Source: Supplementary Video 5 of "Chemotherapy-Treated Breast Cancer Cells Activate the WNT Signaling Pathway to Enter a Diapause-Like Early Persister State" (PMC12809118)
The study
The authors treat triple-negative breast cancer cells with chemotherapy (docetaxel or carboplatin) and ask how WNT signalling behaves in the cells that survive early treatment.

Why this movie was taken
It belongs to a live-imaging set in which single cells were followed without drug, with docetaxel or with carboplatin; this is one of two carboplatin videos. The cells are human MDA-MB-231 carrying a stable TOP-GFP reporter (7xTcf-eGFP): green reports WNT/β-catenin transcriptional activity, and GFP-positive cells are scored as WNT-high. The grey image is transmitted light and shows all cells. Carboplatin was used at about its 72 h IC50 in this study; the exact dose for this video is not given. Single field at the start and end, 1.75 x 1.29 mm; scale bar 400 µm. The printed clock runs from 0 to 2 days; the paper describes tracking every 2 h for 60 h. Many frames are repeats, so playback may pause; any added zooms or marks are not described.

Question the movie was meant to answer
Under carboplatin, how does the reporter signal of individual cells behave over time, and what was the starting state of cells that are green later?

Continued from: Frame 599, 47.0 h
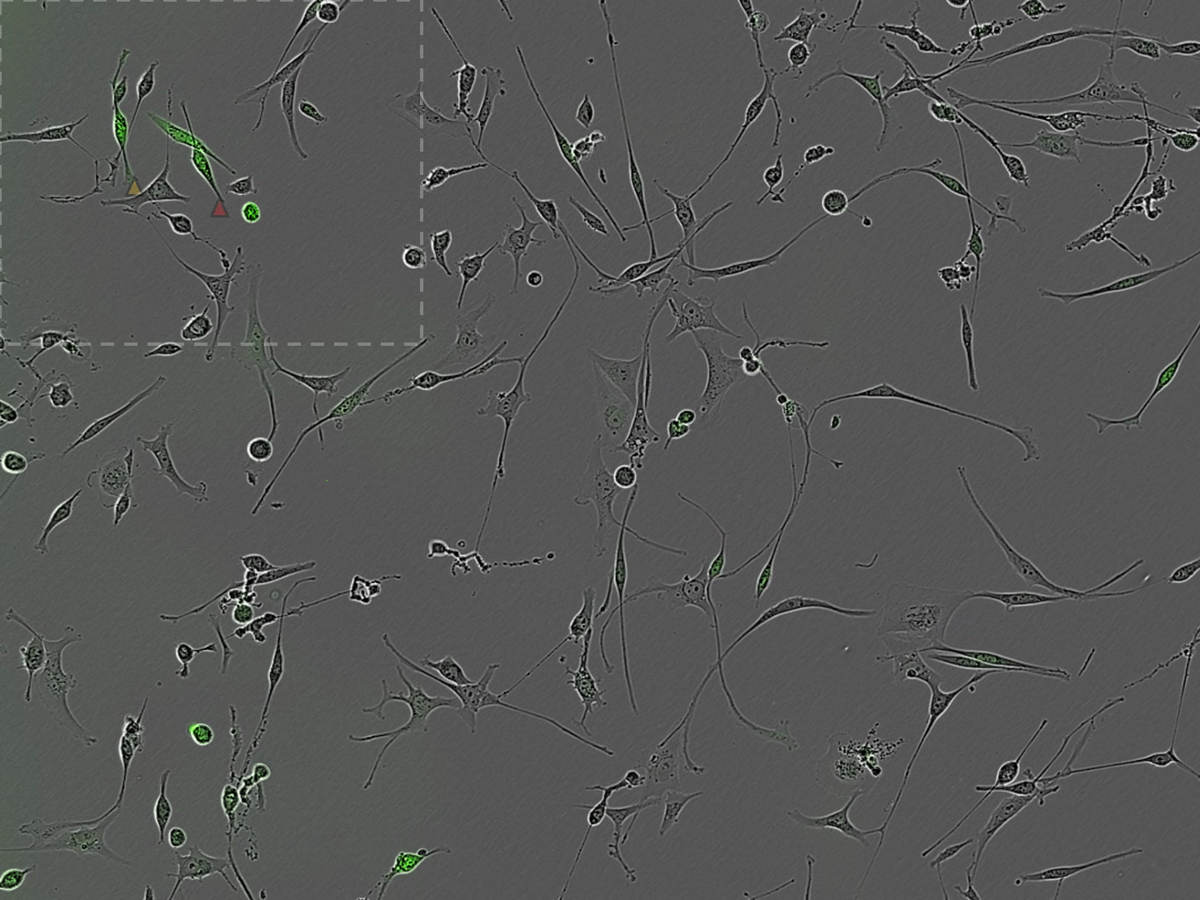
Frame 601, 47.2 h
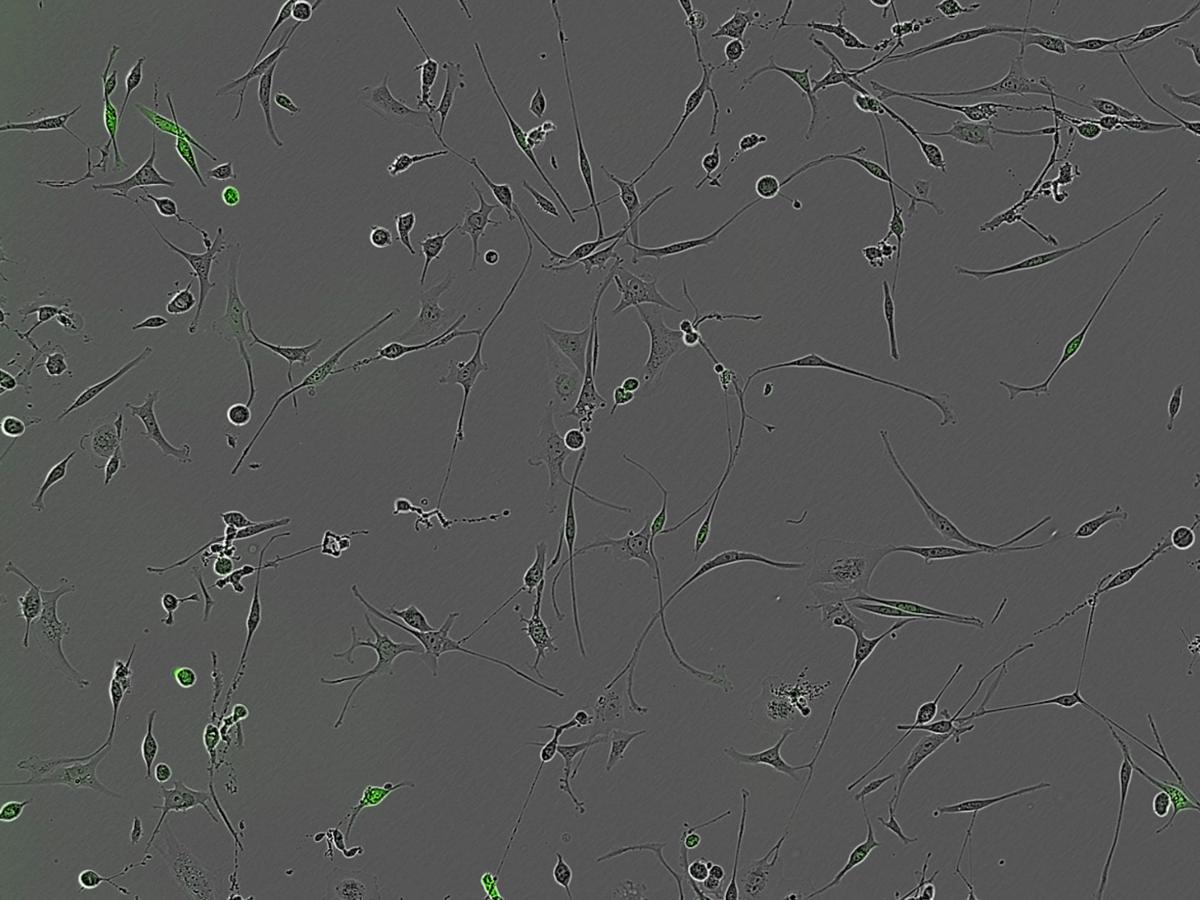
The cells are unchanged: this is still the endpoint at about 48 h, with the view still widening, so there is no new migration, division, death or reporter switching to read.

The wider view shows that TOP-GFP-bright cells are still a scattered minority among many dim or undetectable survivors, so carboplatin has not produced uniform WNT activation by this time. Bright cells include the extended marked pair, an isolated spindle, a compact sphere and irregular cells near the lower edge. Weak signal in rounded or blebbing cells is harder to interpret, because compaction concentrates residual GFP and dying cells can autofluoresce.

A similar minority could arise from persistence, induction offset by death, or both. The marked cells support persistence of GFP, and the spindle pair that began below detection supports some induction, but the newly revealed positive cells have no traced starting state.

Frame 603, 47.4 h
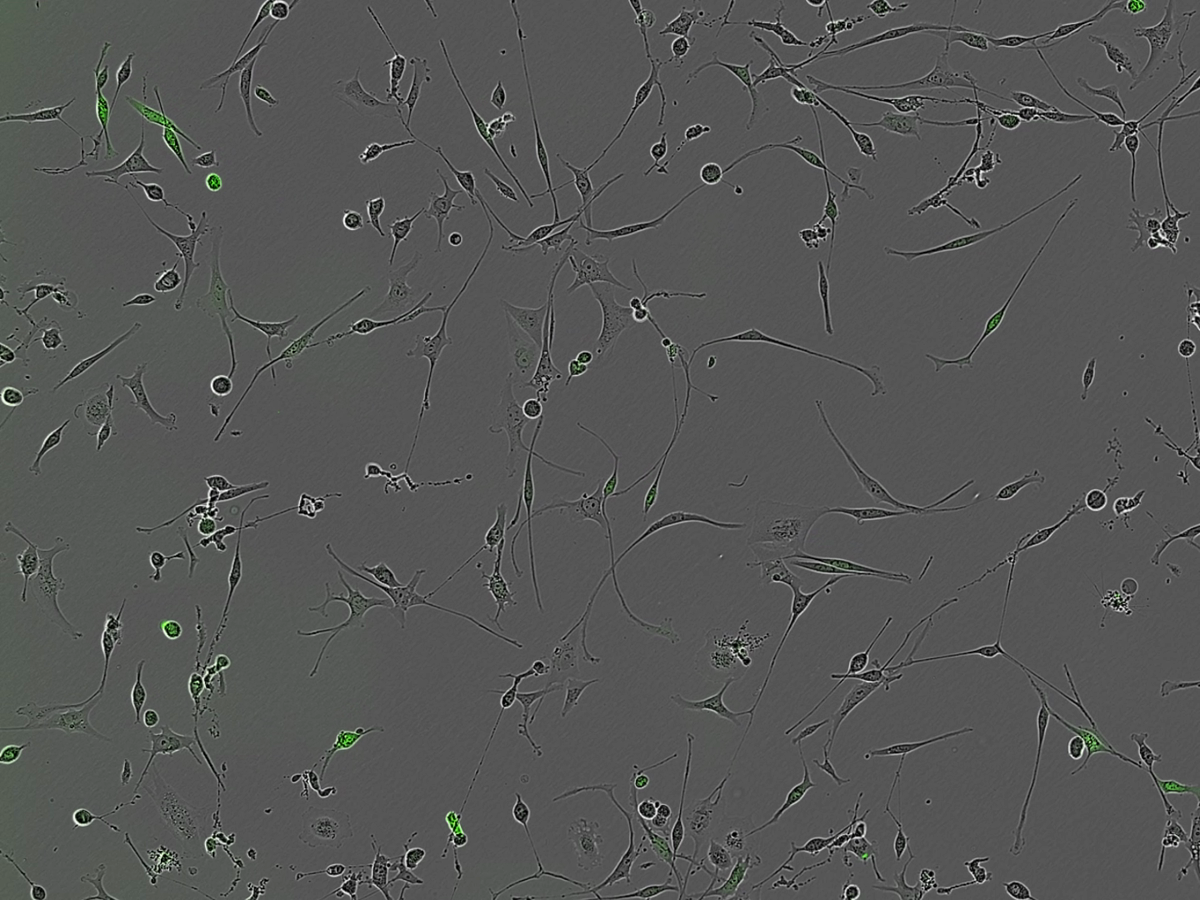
The cells have not changed: this is still the endpoint, about 48 h into carboplatin, with every cell keeping its shape, contacts and TOP-GFP level while the view zooms out.

The wider view adds more cells to the same mixed outcome. Spread spindles without detectable GFP lie next to cells reduced to beaded processes and bleb clusters, so some cells have died while close neighbours in the same medium stay attached. That probably reflects cell-to-cell differences in carboplatin damage, cell-cycle position or apoptotic threshold. A few very broad, thin, granular cells near the lower edge could be arrested or polyploid survivors, or cells in late breakdown.

The additional TOP-GFP-positive cells, including a bright sphere and a few spread cells at the margins, remain a minority. None has a traced starting state, so they cannot separate persistence from induction.

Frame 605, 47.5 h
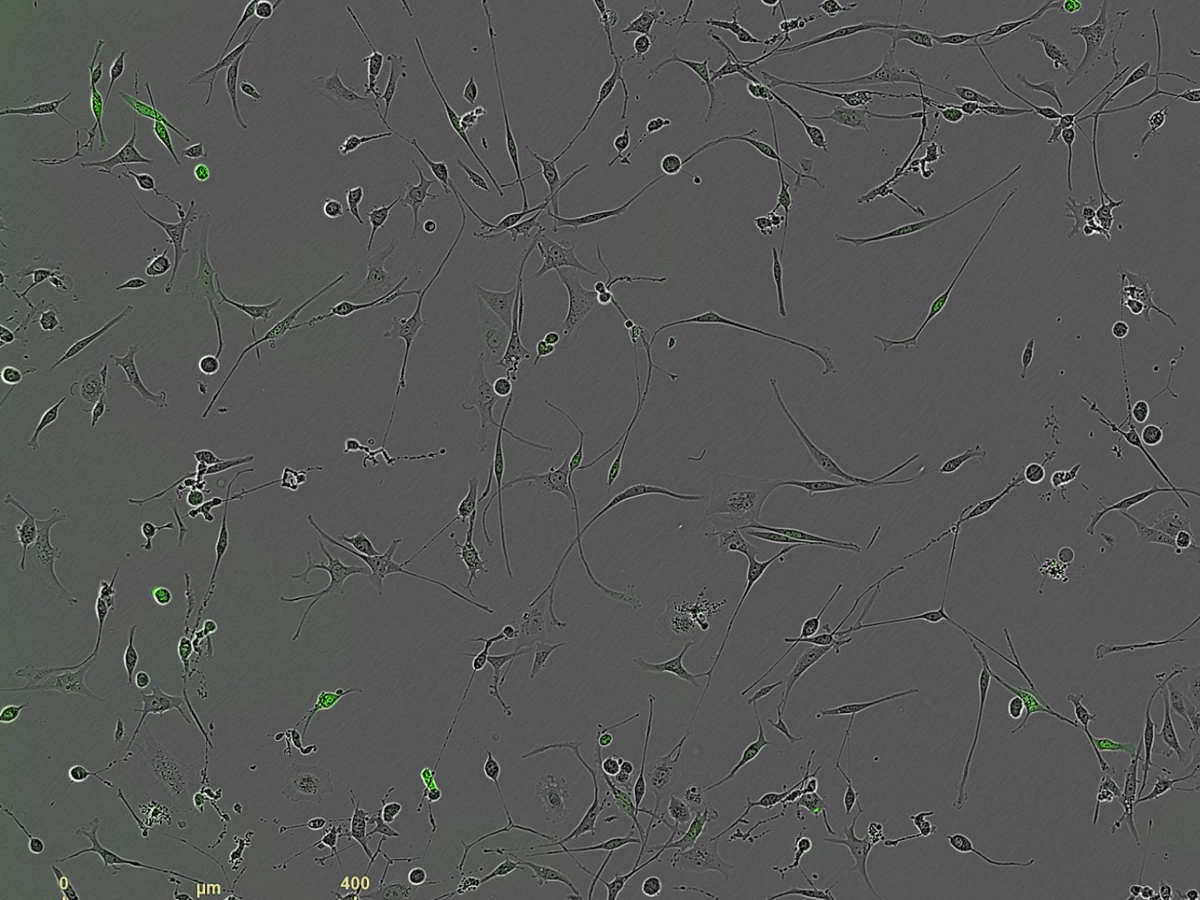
The cells have not changed: this is the same endpoint, about 48 h into carboplatin, now seen in nearly the whole field, so nothing new can be read about movement, division, death or reporter switching.

The wide view puts roughly 20 to 30 clearly TOP-GFP-positive cells or cell bodies, plus a fainter group, among many cells near or below detection. At a matching brightness cut-off, fewer than ten were this bright at time zero. They span several conditions: the marked pair and a lone spindle remain extended, several positive cells are compact spheres, and one near the lower edge is a constricted, blebbed body on a beaded thread, probably dying. High reporter signal therefore accompanies both survival and damage. Faint signal at the left margin is unreliable because the background there is also raised.

Since divisions, deaths, rounding and migration have all altered the population, comparing totals with time zero cannot by itself measure induction. The traced evidence is firmer: the marked pair was WNT-high at the start and is still GFP-positive, which supports persistence, while the spindle pair began below detection and gained signal, which supports induction in a few cells.

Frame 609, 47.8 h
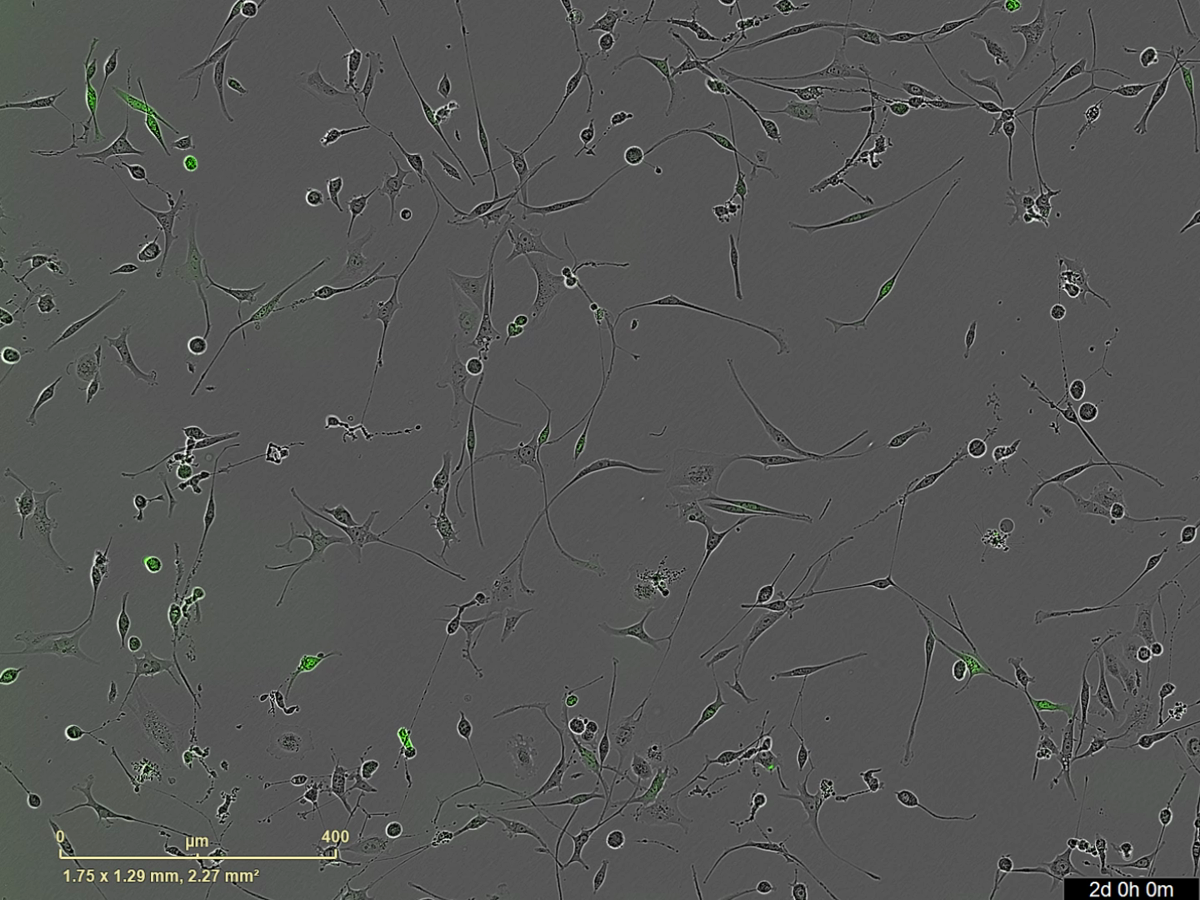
The cells have not changed. The clock now prints 2 d 0 h, confirming that this is the 48 h endpoint, and the view is almost at the full field. The few spread, rounded and fragmenting cells added at the edges are mostly near or below TOP-GFP detection, so positive cells remain a minority.

The endpoint adds weight to one point about the marked pair: neither cell visibly divided in 48 h, although other cells did, so both are probably arrested or slow-cycling. Carboplatin damage need not be the reason, because the two marked WNT-high cells in the study's untreated movie also stay positive without a clear division while the culture around them becomes crowded. Without division, stable eGFP is not halved between daughters, and it could persist even if TCF-driven transcription fell late on. The early rise in the pair's total signal does require new GFP, so transcription was active during the first day. The pair traces later positivity back to a positive start, but cannot show continuous WNT activity to 48 h.

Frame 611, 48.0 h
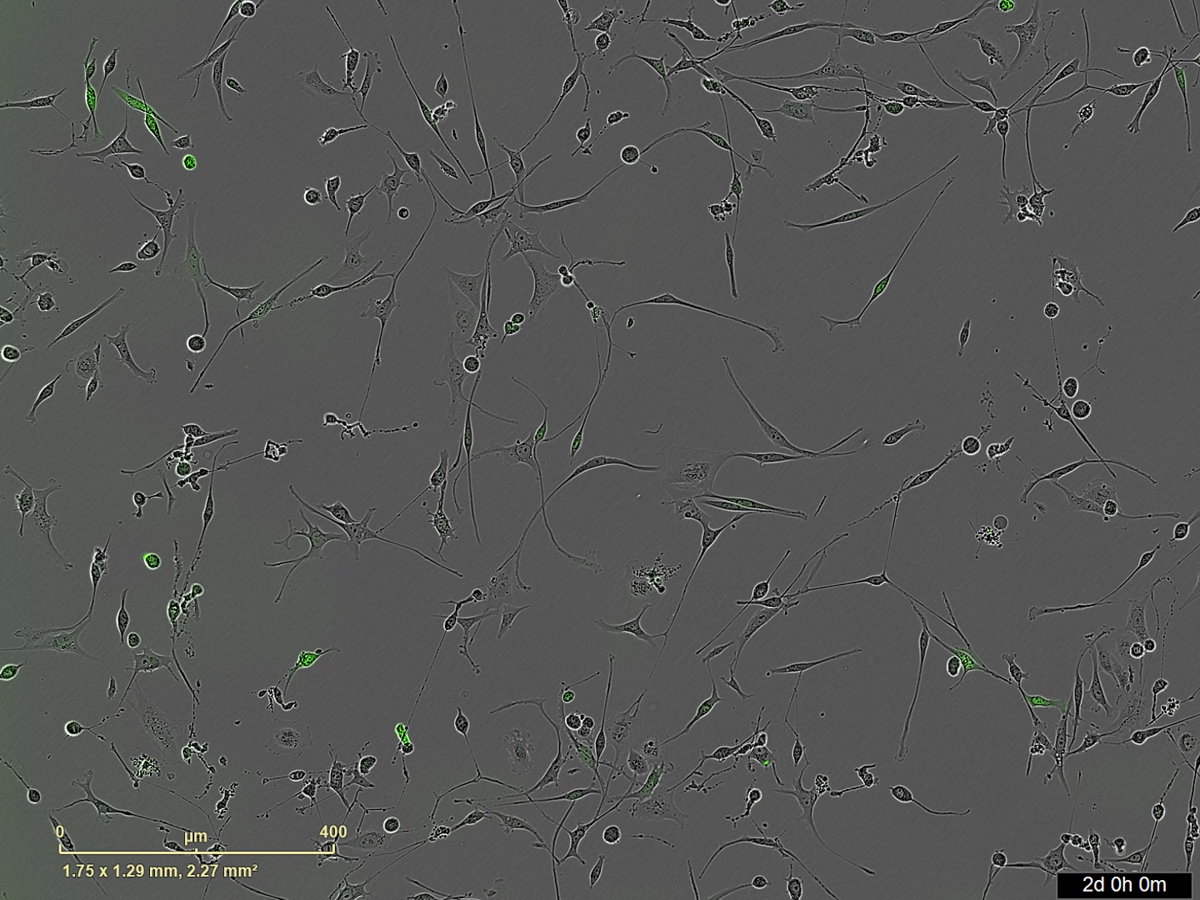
The cells have not changed. The clock still reads 2 d 0 h, and every cell keeps its shape, contacts and TOP-GFP level, so this remains the 48 h endpoint, now seen in the full field.

The held image does show WNT-reporter-positive cells in different conditions within one neighbourhood: an irregular cell still attached by its processes, a smooth sphere, and a constricted body on a beaded thread that is probably dying. GFP is excluded from small, vacuole-like spots in the attached cell, which may reflect stress, but its earlier history was not followed. Positivity here therefore reports past TCF-driven transcription, not health or likely survival.

The movie ends with the marked pair's later GFP traced to a WNT-high start. Beside that persistence, one unmarked spindle pair is traced from below detection to weak but lasting signal, so a few cells also appear to have switched on within 48 h, at much lower output than the marked cells.

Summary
These MDA-MB-231 cells report WNT output through β-catenin: when it escapes destruction, it joins TCF/LEF on DNA and drives eGFP, which appears late and persists. This line is known to have very low WNT transcription in standard culture but to respond when stimulated (PMC8340846), and at 0 h most cells are below detection. A scattered minority is TOP-GFP positive, including the two adjoining cells the authors mark. Over the first 6 h the cells migrate and some divide. Apparent divisions continue to about 30 h and include at least one reporter-positive cell, so the population does not arrest at once, as expected if carboplatin crosslinks act mainly when cells replicate or divide.

Isolated fragmentation is visible by 24 h; death becomes plain from about 34–36 h and spreads to 48 h. A positive cell, round for about 18 h, breaks into blebs by 40–42 h, and GFP-negative cells crumble too. Both marked cells change shape repeatedly but stay attached and positive, with no visible division. At 48 h positive cells are still a minority, though about 20–30 are clearly positive against fewer than ten at the start.

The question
The movie answers this for a few cells. The marked cells are positive at 0 h and throughout, so their later signal traces to a WNT-high start. Their combined signal roughly doubles between 6 and 14 h while they spread, so GFP was still being made; later changes mostly follow compaction or spreading. One unmarked pair of spindle cells behaves differently: at or near background for 8–10 h, it becomes detectable by 14 h without compacting, strengthens to about 40 h and stays positive. Persistence is thus shown for the selected pair, and weak induction is likely in at least one other pair, which could have started just under the detection limit or gained autofluorescence. Stable eGFP cannot prove continuous WNT activity. The clip has no untreated cells, but in the study's untreated movie the field crowds far more and bright cells also increase, from about 4 to 15, so drug-specific induction cannot be read from these counts.

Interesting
1. The marked WNT-high pair shows no division in 48 h. Confidence is moderate for no division and low for a drug effect, because the marked pair in the untreated movie also shows no clear division; yet an unmarked positive cell here probably divides at 18–22 h. WNT-high cells may often be slow-cycling, which would preserve undiluted GFP. A FUCCI reporter with destabilised GFP, with and without drug, would test it.

2. Some positive cells stay round for 14 h or more, and one then fragments. This could be mitotic arrest leading to death, or detachment followed by apoptosis. Long rounding need not be fatal or drug-specific: an untreated WNT-high cell stayed compact for most of about a day and then spread. Confidence is high for the fragmentation and low for the cause. Labelled histone H2B and a caspase-3/7 dye would separate these.

3. Many cells grow much longer, thinner processes by 34 h than at 6 h, and some become broad and flat. The untreated movie shows this much less, though its cells are more crowded. Drug-induced cytoskeletal remodelling, failed retraction during migration, or enlargement after arrest could explain it. Confidence is high for the shape change and moderate for a drug effect. Density-matched imaging with actin, tubulin, DNA-content and senescence markers would test it.

